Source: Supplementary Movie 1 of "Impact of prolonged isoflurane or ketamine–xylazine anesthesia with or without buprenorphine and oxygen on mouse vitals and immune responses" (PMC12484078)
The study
The authors compare long anesthesia of mice with isoflurane, ketamine–xylazine, or ketamine–xylazine plus oxygen, measuring vital signs and the immune response to an inactivated influenza vaccine.

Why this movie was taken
It is the neutrophil movie of the cell motility experiment. Two-photon intravital imaging of the surgically exposed popliteal lymph node of vaccinated mice; panels left to right: KX (ketamine–xylazine), KXO2 (with oxygen), Iso (isoflurane, with buprenorphine given beforehand). Transferred cells: neutrophils (ECFP), T cells (GFP), B cells (CMTMR dye). Macrophages are stained with anti-CD169 Alexa Fluor 647; collagen second harmonic was also excited. No colour key is given; probably neutrophils are cyan/blue, T cells green, B cells red and macrophages white. Separate blue signal is unassigned. Cyan lines are probably the manual neutrophil tracks. Methods: 40 µm stack every 30 s for 30 min. Printed clocks run from 0 to about 29.5 min. Scale bar 50 µm.

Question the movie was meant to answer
How do neutrophils move in the lymph node under each anesthetic protocol, and do speed and straightness differ between protocols?

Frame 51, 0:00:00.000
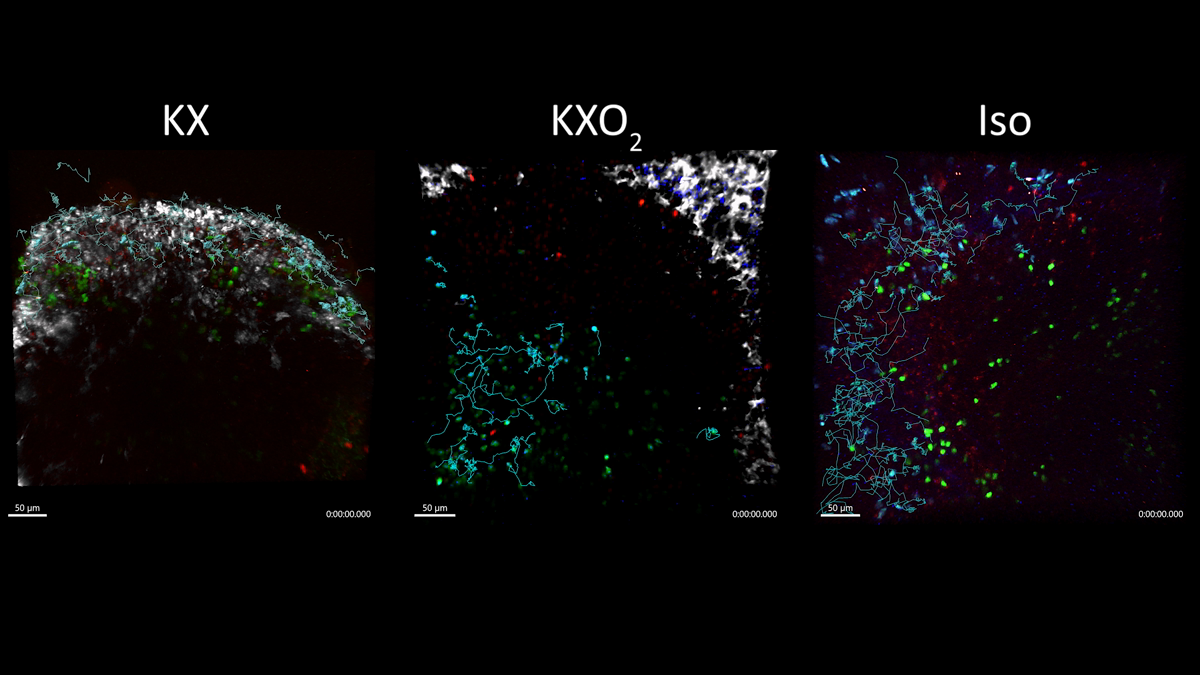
The popliteal lymph node filters lymph from the lower leg. CD169-positive macrophages line its sinuses and capture incoming antigen, such as this inactivated influenza vaccine, while B cells and T cells normally occupy follicles and the deeper T zone. Neutrophils entering an inflamed node crawl by actin-driven, amoeboid movement, steered by chemoattractants and tissue structure. Anesthesia could alter this crawling through oxygenation, blood flow, temperature or direct drug effects on the cells; the experiment tests whether speed and straightness change.

At time zero the three nodes are sampled in different neighbourhoods. Under KX, macrophages form a dense cap beneath the node's curved edge, and neutrophil paths crowd along it, with T cells just beneath. Under KXO2, macrophages form a meshwork with cell-sized gaps, perhaps sinus-associated, but most neutrophils lie far from it, among T cells. Under isoflurane, neutrophils crowd one flank beside T cells, with no obvious macrophage network.

The paths are already drawn, so they probably show each cell's whole journey rather than past movement; one isolated KXO2 neutrophil sits at the end of its own track. Their mix of tight coils and longer runs suggests varied behaviour within each node, but the differing locations could influence motility as much as the anesthetic.

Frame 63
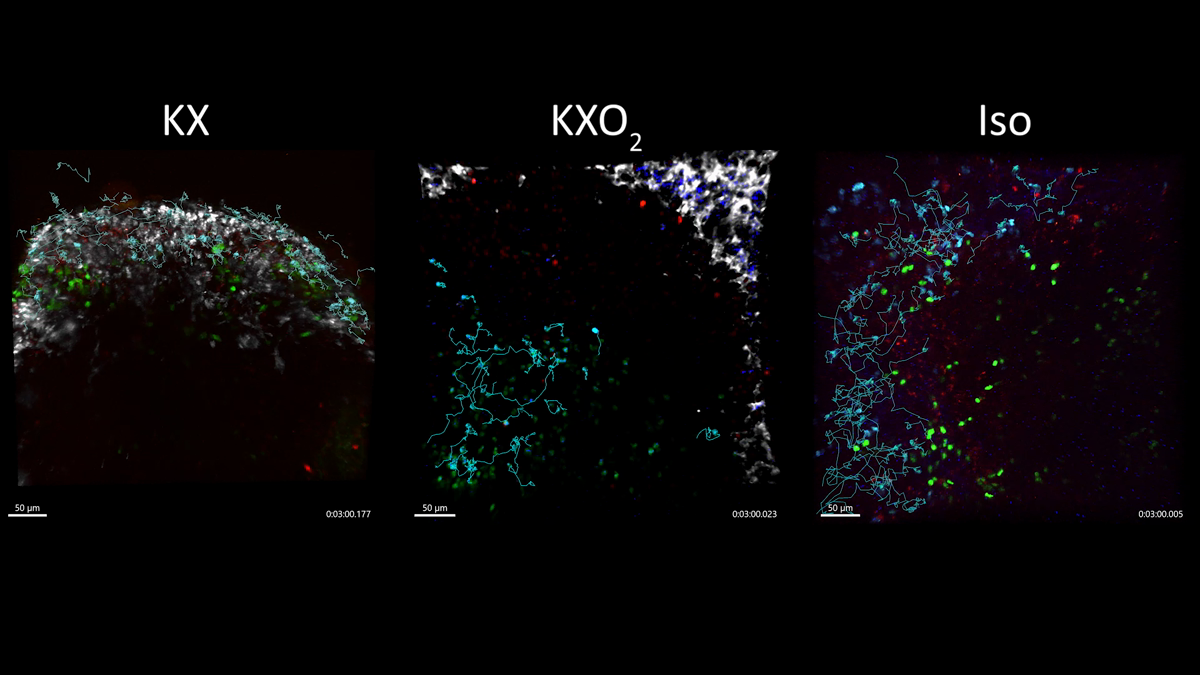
Most neutrophils are exploring locally, though not all: no coordinated stream or swarm forms, but under isoflurane a bright neutrophil on the upper flank, with no path drawn on it, probably travels inward by roughly 45 µm between 0.5 and 3 minutes. A second bright cell nearby leaves some doubt that it is the same one throughout. It alternates between stretched and compact forms, which fits amoeboid crawling, probably an actin-rich front pulling while myosin squeezes the rear. T cells there also reposition individually, so motility is not confined to neutrophils.

Under KXO2, the isolated neutrophil stays round and moves only 2–3 µm. The CD169 meshwork keeps its shape but slides by about the same distance in the same direction, so the tissue carries the cell, which is itself pausing. Under KX, crowding along the macrophage cap hides individual displacements, and the cap too slides by several micrometres.

The paths have not grown, supporting the view that they show whole journeys. Their lengths therefore do not describe this interval, and no anesthetic difference can yet be read.

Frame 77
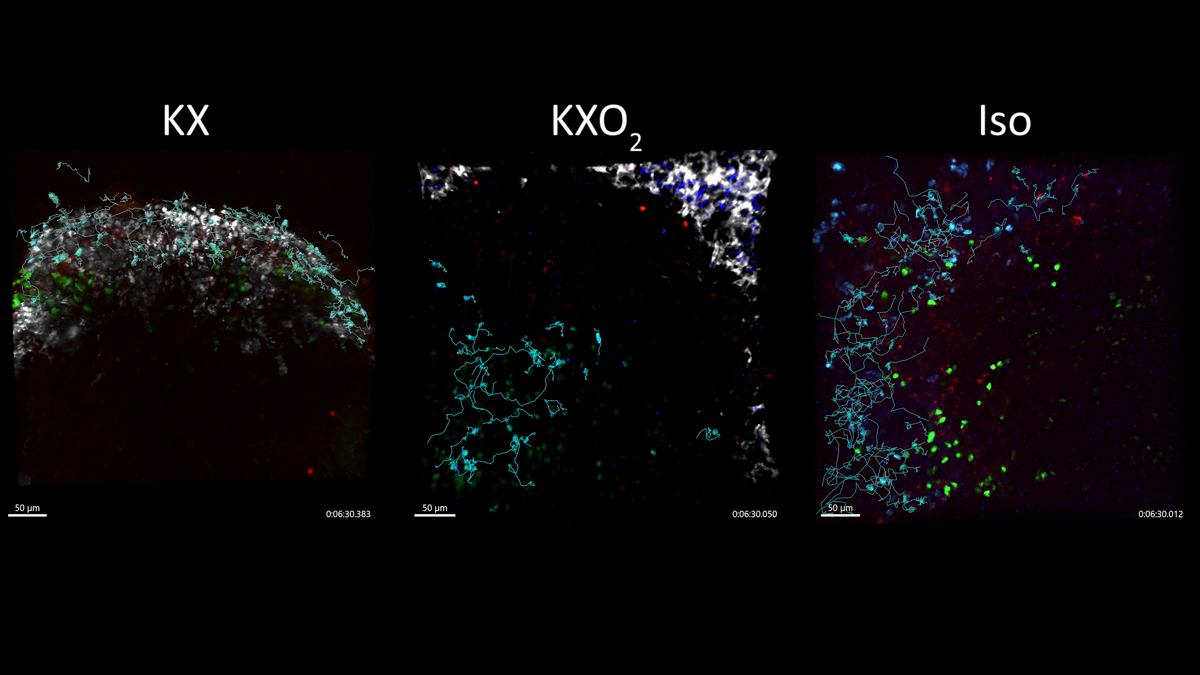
The neutrophils keep crawling individually, switching between pauses and runs, and no swarm forms. Under KXO2, the isolated neutrophil stays rounded until about 4.5 minutes, then lengthens to about twice its width and advances some 9 µm along its track by 6.5 minutes, with only 2–3 µm of that owed to tissue sliding. This fits repolarisation, probably as actin protrusion at a new front takes over.

Under isoflurane, the bright upper-flank neutrophil alternates between stretched and compact while heading back outward, by roughly 35 µm in these 3.5 minutes. That is about 10 µm per minute, so its shape changes accompany real travel. A nearby T cell, by contrast, only jostles within about a cell diameter, perhaps held by contacts with neighbours.

The KXO2 macrophage meshwork keeps its pattern but slides slowly, and its B cells ride with it. Under KX, the macrophage pattern slides faster, at more than 1 µm per minute, towards the node's interior and along the cap. Resident macrophages should not relocate together like this, so the node itself is moving, which can inflate apparent motility in both panels.

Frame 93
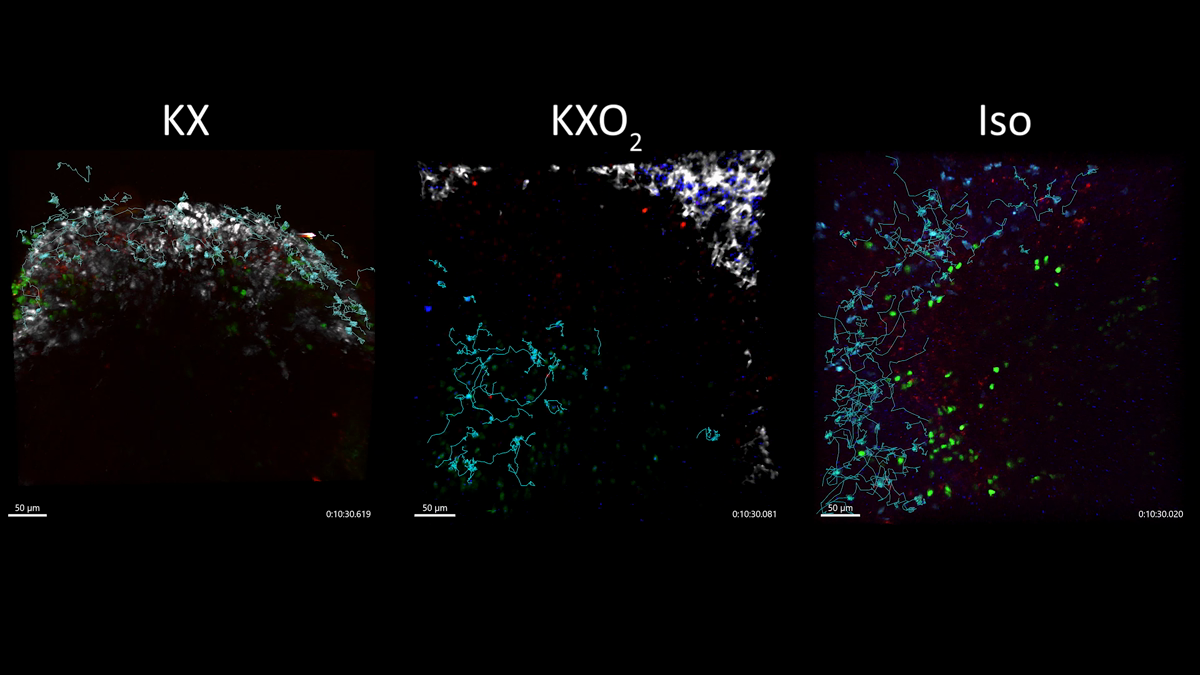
The neutrophils are still patrolling individually, and some drop out of view. Under KXO2, the isolated neutrophil completes a directed run: it covers about 17 µm between 6.5 and 8.5 minutes, near 8 µm per minute, dims from 8 minutes and is last seen faintly at the far end of its track around 9–9.5. Its path thus matches its whole journey, and it probably sank out of the 40 µm stack as it went. The pace sits where patrolling and directed migration overlap in neutrophils tracked in this node after influenza vaccination (PMC6881817).

Under isoflurane, the bright upper-flank neutrophil keeps moving toward the corner of the sampled field and is gone by 8.5 minutes. It may have left sideways or in depth; no debris or gathering neighbours suggest death. Such exits shorten tracks and make straightness harder to compare. T cells there keep rearranging near the neutrophils.

The KXO2 meshwork slides a further few micrometres. Under KX, deeper macrophage and T-cell signals fade together while the outer cap stays bright and slides inward, favouring node movement over coordinated migration. Outside the cap, a KX neutrophil comes into view at 10.5 minutes at one end of an isolated track.

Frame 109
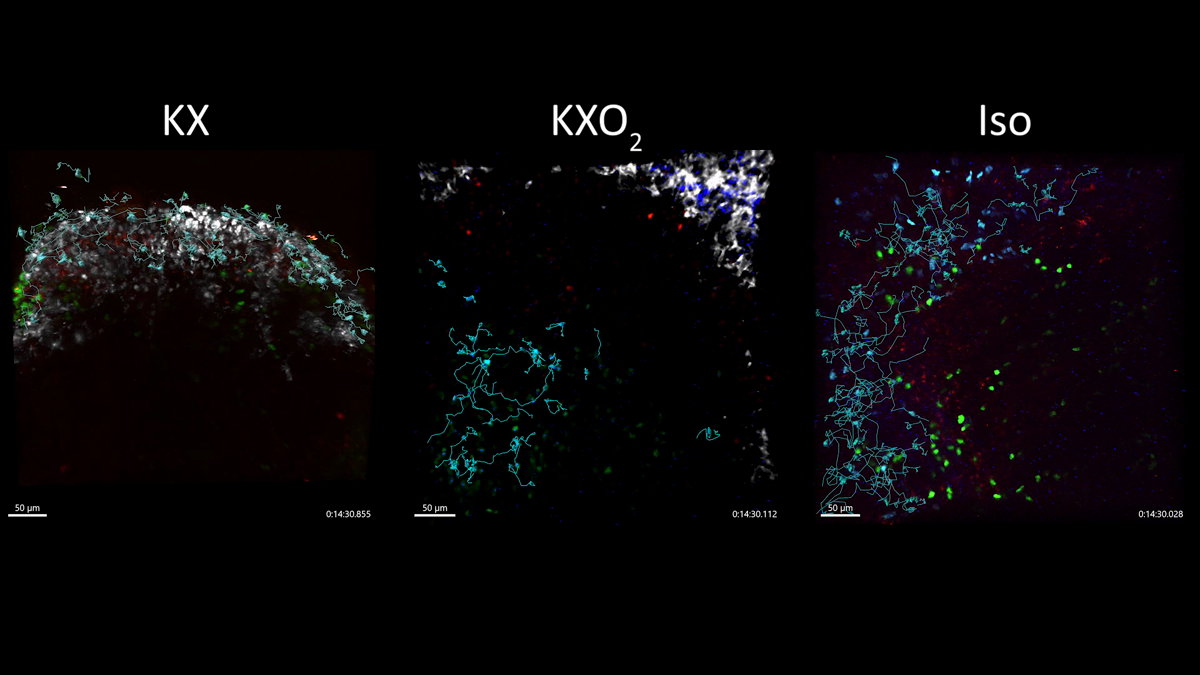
Neutrophils continue to turn over through the imaged tissue, and cells now enter as well as leave. Under isoflurane, one outer-flank track stays empty until about 13 minutes, then a neutrophil appears at its outer end by 13.5 and is still there at 14.5. It probably crawled in from another depth or past the field edge, which fits tracks that show whole journeys. The lower T-cell group keeps its spacing while its members shuffle.

Under KX, where the cap's crowding hides most cells, the newly visible neutrophil outside it can be followed singly. It moves nearly 20 µm within 30 seconds, dwells for more than two minutes within about a cell diameter, then sets off again by 14.5 minutes. Stop-and-go crawling is therefore present under this protocol too. No swarm is visible.

Under KXO2, two B cells beside the macrophage meshwork come about 12 µm closer together in four minutes. That 3 µm per minute is slow beside the roughly 8 µm per minute measured for transferred B cells in this node (PMC9627044). The unassigned signal in the meshwork gaps shifts from sample to sample, arguing against stable collagen; mobile cells or noise are possible.

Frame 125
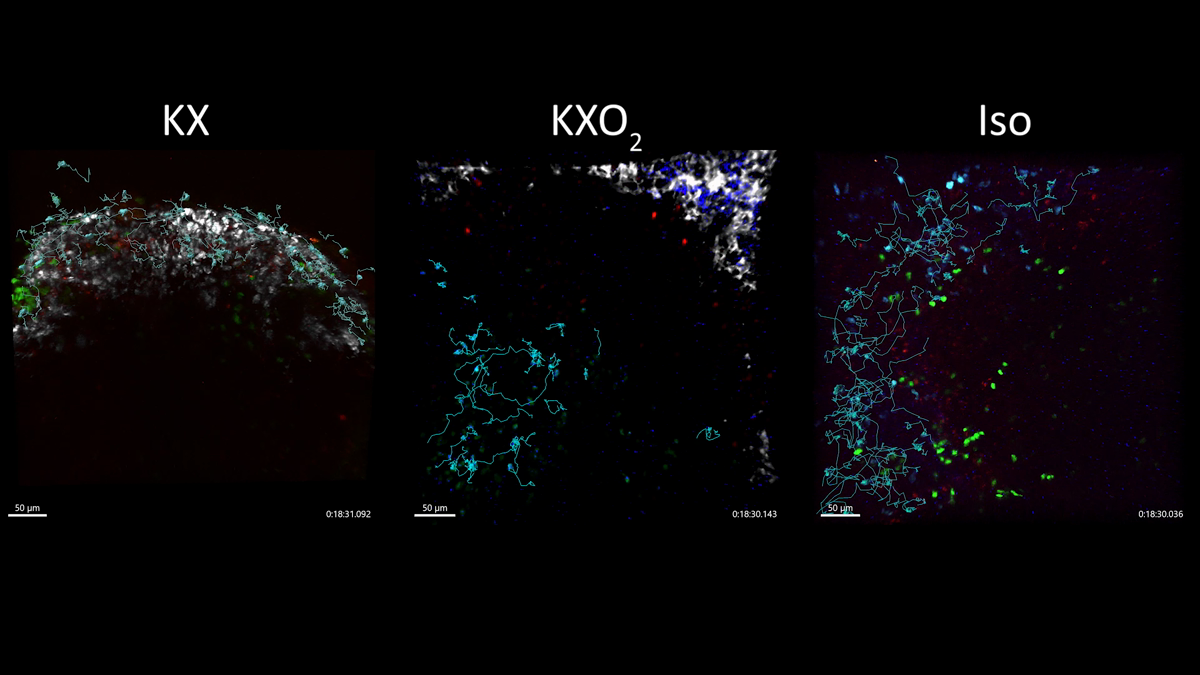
Motility is intermittent in B cells as well as neutrophils. Under KXO2, one of the two B cells beside the macrophage meshwork stops idling and moves about 20 µm, mostly after 15.5 minutes. The meshwork slides some 3 µm the same way, so roughly 16 µm is true crawling, about 5 µm per minute and within the range reported for B cells in this node (PMC9627044). Its earlier slow creep was probably a pause, not a lasting slowdown under this anesthetic. The partner wanders several micrometres and returns. A cue from the macrophages is possible but untested.

Under KX, the neutrophil outside the cap runs about 20 µm further along its track, at roughly 5–6 µm per minute. It moves outward and against the node's inward slide, so drift cannot explain it. Deep macrophage and T-cell signals there keep fading steadily, while T cells at one flank brighten.

In the KXO2 node, a cell-sized object beside a short neutrophil track at 16–17.5 minutes shows only the unassigned signal and lacks the mixed signal of tracked neutrophils, so its identity is open.

Under isoflurane, neutrophils remain dispersed and the lower T cells draw only slightly closer together.

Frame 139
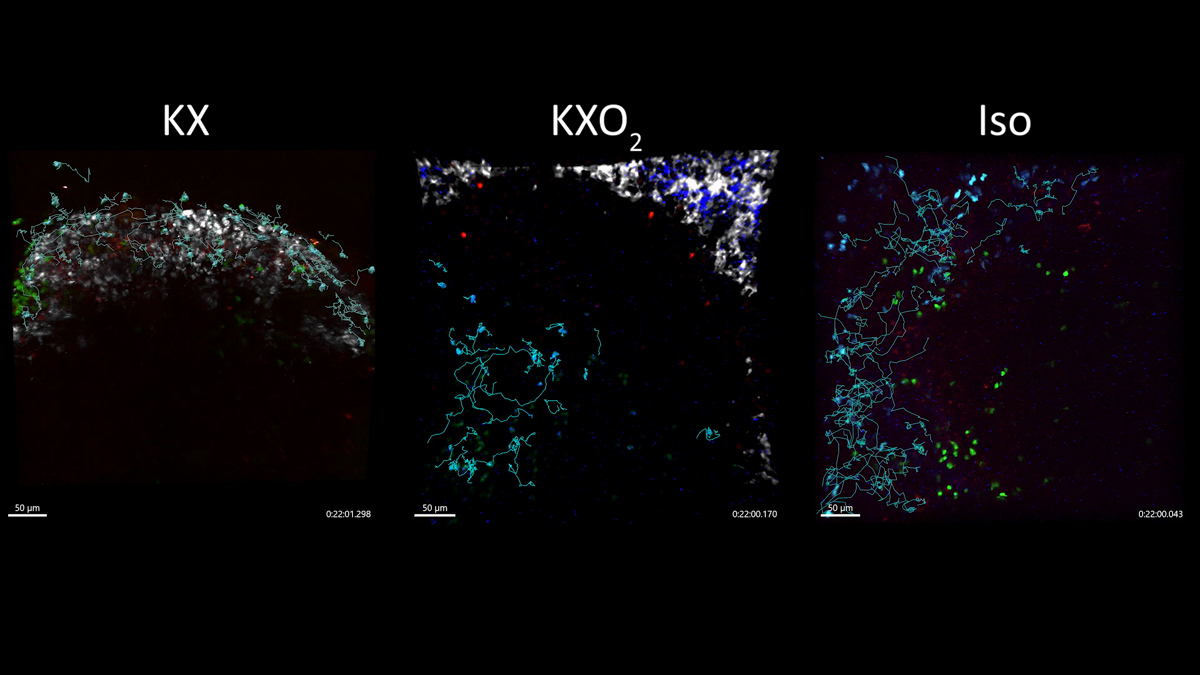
The KXO2 B cell keeps up its run and then halts, which shows persistent crawling rather than a brief jump. It travels nearly 20 µm further, past the inner edge of the macrophage meshwork, before stopping at about 21.5–22 minutes. The meshwork slides 4–5 µm meanwhile, so the cell's own advance is about 15 µm, near 4 µm per minute. Its partner stays within a few micrometres, so two neighbouring B cells under the same anesthetic are in different motility states. The run probably reflects stable front–rear polarity; guidance by stroma or chemokine is possible.

A KXO2 neutrophil brightens at about 20 minutes on the last arm of a short hooked track and then edges along within roughly a cell length. The KX neutrophil outside the cap likewise ends its run at the far end of its track by about 20 minutes and stays there, so running cells stop under both protocols.

More cells become visible outside the KX cap. Those without tracks look like T cells here, but in the authors' T-cell movie of the same field they carry the same mixed signal as tracked neutrophils, so most are probably neutrophils.

Under isoflurane, several neutrophils outside the tracked flank still have no path, so the tracks sample the population incompletely. The lower T-cell group holds its spacing.

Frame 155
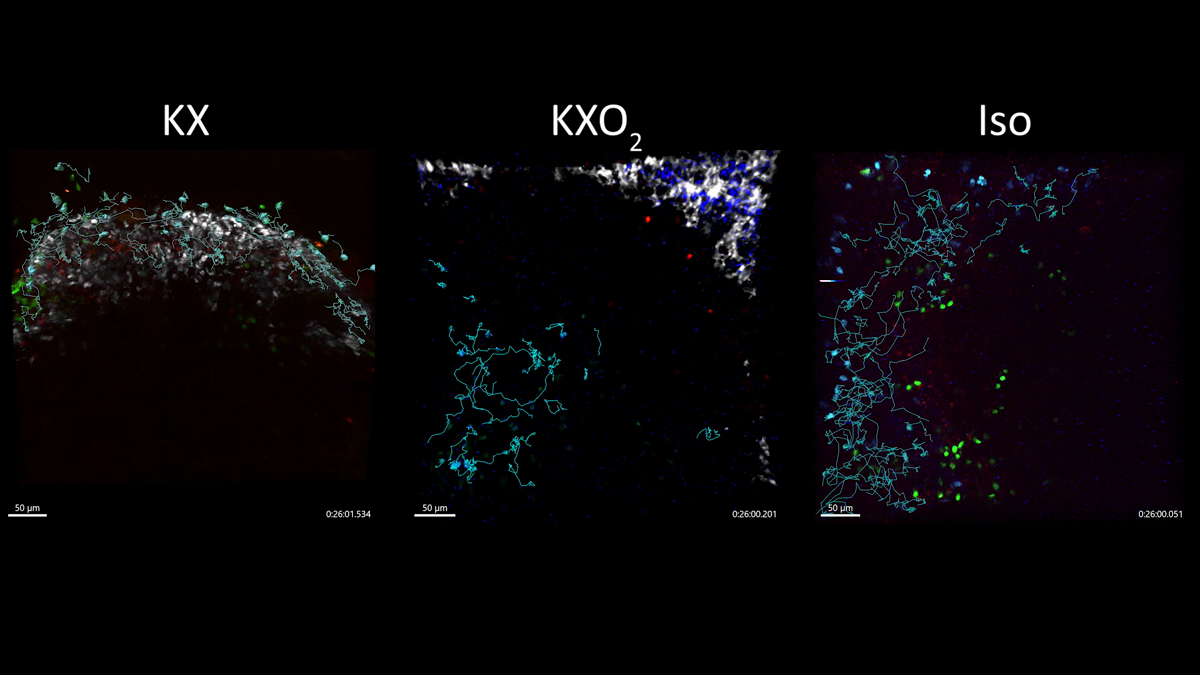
The KXO2 B cell's run has ended. Both bright B cells beside the macrophage meshwork now shift only a few micrometres in four minutes, so persistent crawling gives way to another pause, probably through loss of polarity or retention by local contacts. A third, dimmer B cell farther along moves about 10 µm, but the meshwork slides some 5 µm the same way, so only about half is crawling. Two B cells on the opposite side fade together between 23 and 24 minutes, just as the meshwork makes one of its faster slides and a nearby macrophage arm thins. A small depth shift explains their shared loss better than two independent departures.

The KXO2 neutrophil on the short hooked track reaches the end of its path by about 24 minutes and rests there, still visible at 26.

Under isoflurane, the lower T-cell group becomes more compact mainly as its outer members fade from view. Neutrophils there keep turning over without swarming.

Under KX, flank T-cell signal weakens, and more cells gather in view just outside the cap. Most share the mixed signal of tracked neutrophils in the authors' T-cell movie of this field, so neutrophils are likelier than T cells. The node's inward slide may help reveal them.

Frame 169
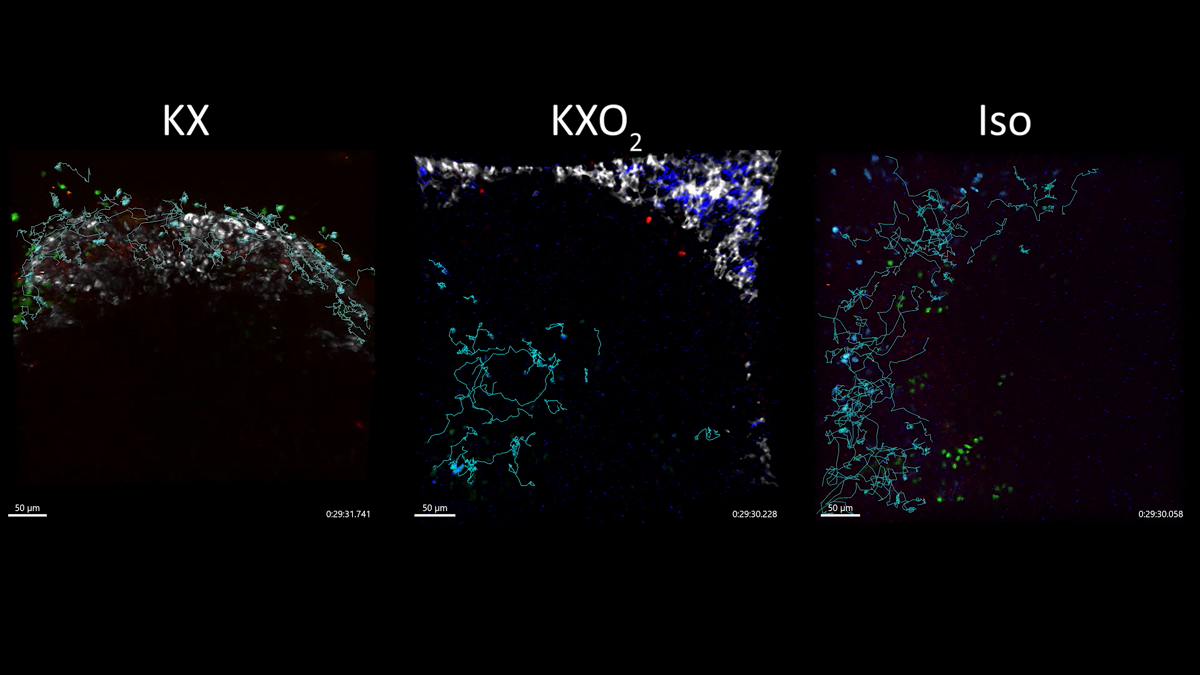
The cells keep alternating between pausing and crawling right to the end, and no neutrophil swarm forms in any node. Under KXO2, the B cell that had ended its run begins creeping again after about 27 minutes. It covers roughly 10 µm while the meshwork hardly moves, and is elongated along its direction of travel by the last sample, which fits renewed polarity. Its neighbour barely moves. The dimmer third B cell vanishes by 27.5 minutes, probably into another depth. The KXO2 neutrophil on the hooked track stays within about a cell diameter of its end, showing that neutrophils also pause for minutes.

Under isoflurane, the lower T cells stay grouped but dim along with T cells elsewhere, so a depth or signal change is likelier than dispersal. Under KX, about a dozen cells or more now lie outside the macrophage cap. Most are probably neutrophils, since they share the mixed signal of the tracked ones in the authors' T-cell movie of this field; a few may be T cells.

The movie shows varied, intermittent motility under every protocol. Because tissue location, drift and cell turnover differ between panels, and by now the KX node has slid about 35 µm and the KXO2 tissue about 25 µm, it cannot rank speed or straightness by eye; that needs drift-corrected tracks and replicate mice.

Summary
The lymph node combines resident CD169 macrophages, which capture antigen, with mobile neutrophils, T cells and B cells that explore the tissue individually. Neutrophils crawled intermittently throughout. Under KXO2, an isolated neutrophil stayed rounded until about 4.5 minutes, then elongated and ran to the far end of its track by about 9, dimming on the way. Under KX, crowding along the macrophage cap hid most cells, but one neutrophil outside it dwelt until 13.5 minutes, then ran about 40 µm outward by 20 and stopped. Under isoflurane, an untracked neutrophil probably travelled about 45 µm in and back out before leaving by 8.5 minutes. No swarm was visible in any node.

A KXO2 B cell idled until about 15.5 minutes, ran some 30 µm relative to the tissue by 22, paused, then crept again after 27. The tissue itself moved: by 28 minutes the KX cap had slid about 35 µm and the KXO2 meshwork about 25 µm, which brought a more continuous meshwork margin into view. Deep KX macrophage and T-cell signals faded steadily; depth shift, bleaching and cell exit could all contribute.

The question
The movie answers this partly: it shows how neutrophils move, but not whether protocols differ. Pauses and runs occur under every protocol, with single runs of roughly 6–8 µm per minute under KX and KXO2 and about 10 under isoflurane, too few to compare. These overlap the patrolling and directed ranges found in this node after influenza vaccination, where swarms formed later in the subcapsular sinus (PMC6881817). Paths are complete at time zero, so they carry no timing, and a long path need not mean a fast cell. KX tracks follow the cap, most KXO2 tracks lie among T cells, and isoflurane tracks fill one flank, so anatomy is confounded with anesthetic. Tissue slides of about 1 µm per minute, depth loss, untracked cells and one node per protocol add uncertainty. Ranking speed or straightness needs drift-corrected tracks and replicate mice.

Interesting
Under KXO2, the unassigned signal roughly doubles its area within the macrophage meshwork, from about 7% to 15% even when the sliding tissue is followed, with its largest step near 18–20 minutes. It could mark cells accumulating in sinus spaces, or tissue entering the imaged depth; fading macrophage signal and rising background could add to it. Confidence in the increase is moderate, in its cause low. Spectral separation and single-label controls would test it.

Under isoflurane, a lower T-cell group is present from the start and becomes more compact, partly because outer members fade from view. Shared contacts with antigen-presenting cells, or local guidance, could hold the rest. Confidence in the persistence is good, in active gathering low. Labelling dendritic cells and stroma, and comparing antigen-specific with non-specific T cells, would help.

Under KX, about a dozen or more cells lie outside the macrophage cap at 29.5 minutes, where hardly any were evident at time zero. Some resemble T cells here, but the authors' T-cell movie of the same field shows most with the neutrophils' mixed signal, so they are probably neutrophils in the subcapsular sinus or outside the node. Confidence in their appearance is good, in their identity moderate, in active exit low, because the node was sliding. Labelling the capsule and lymphatic endothelium, with three-dimensional registration, would separate these.

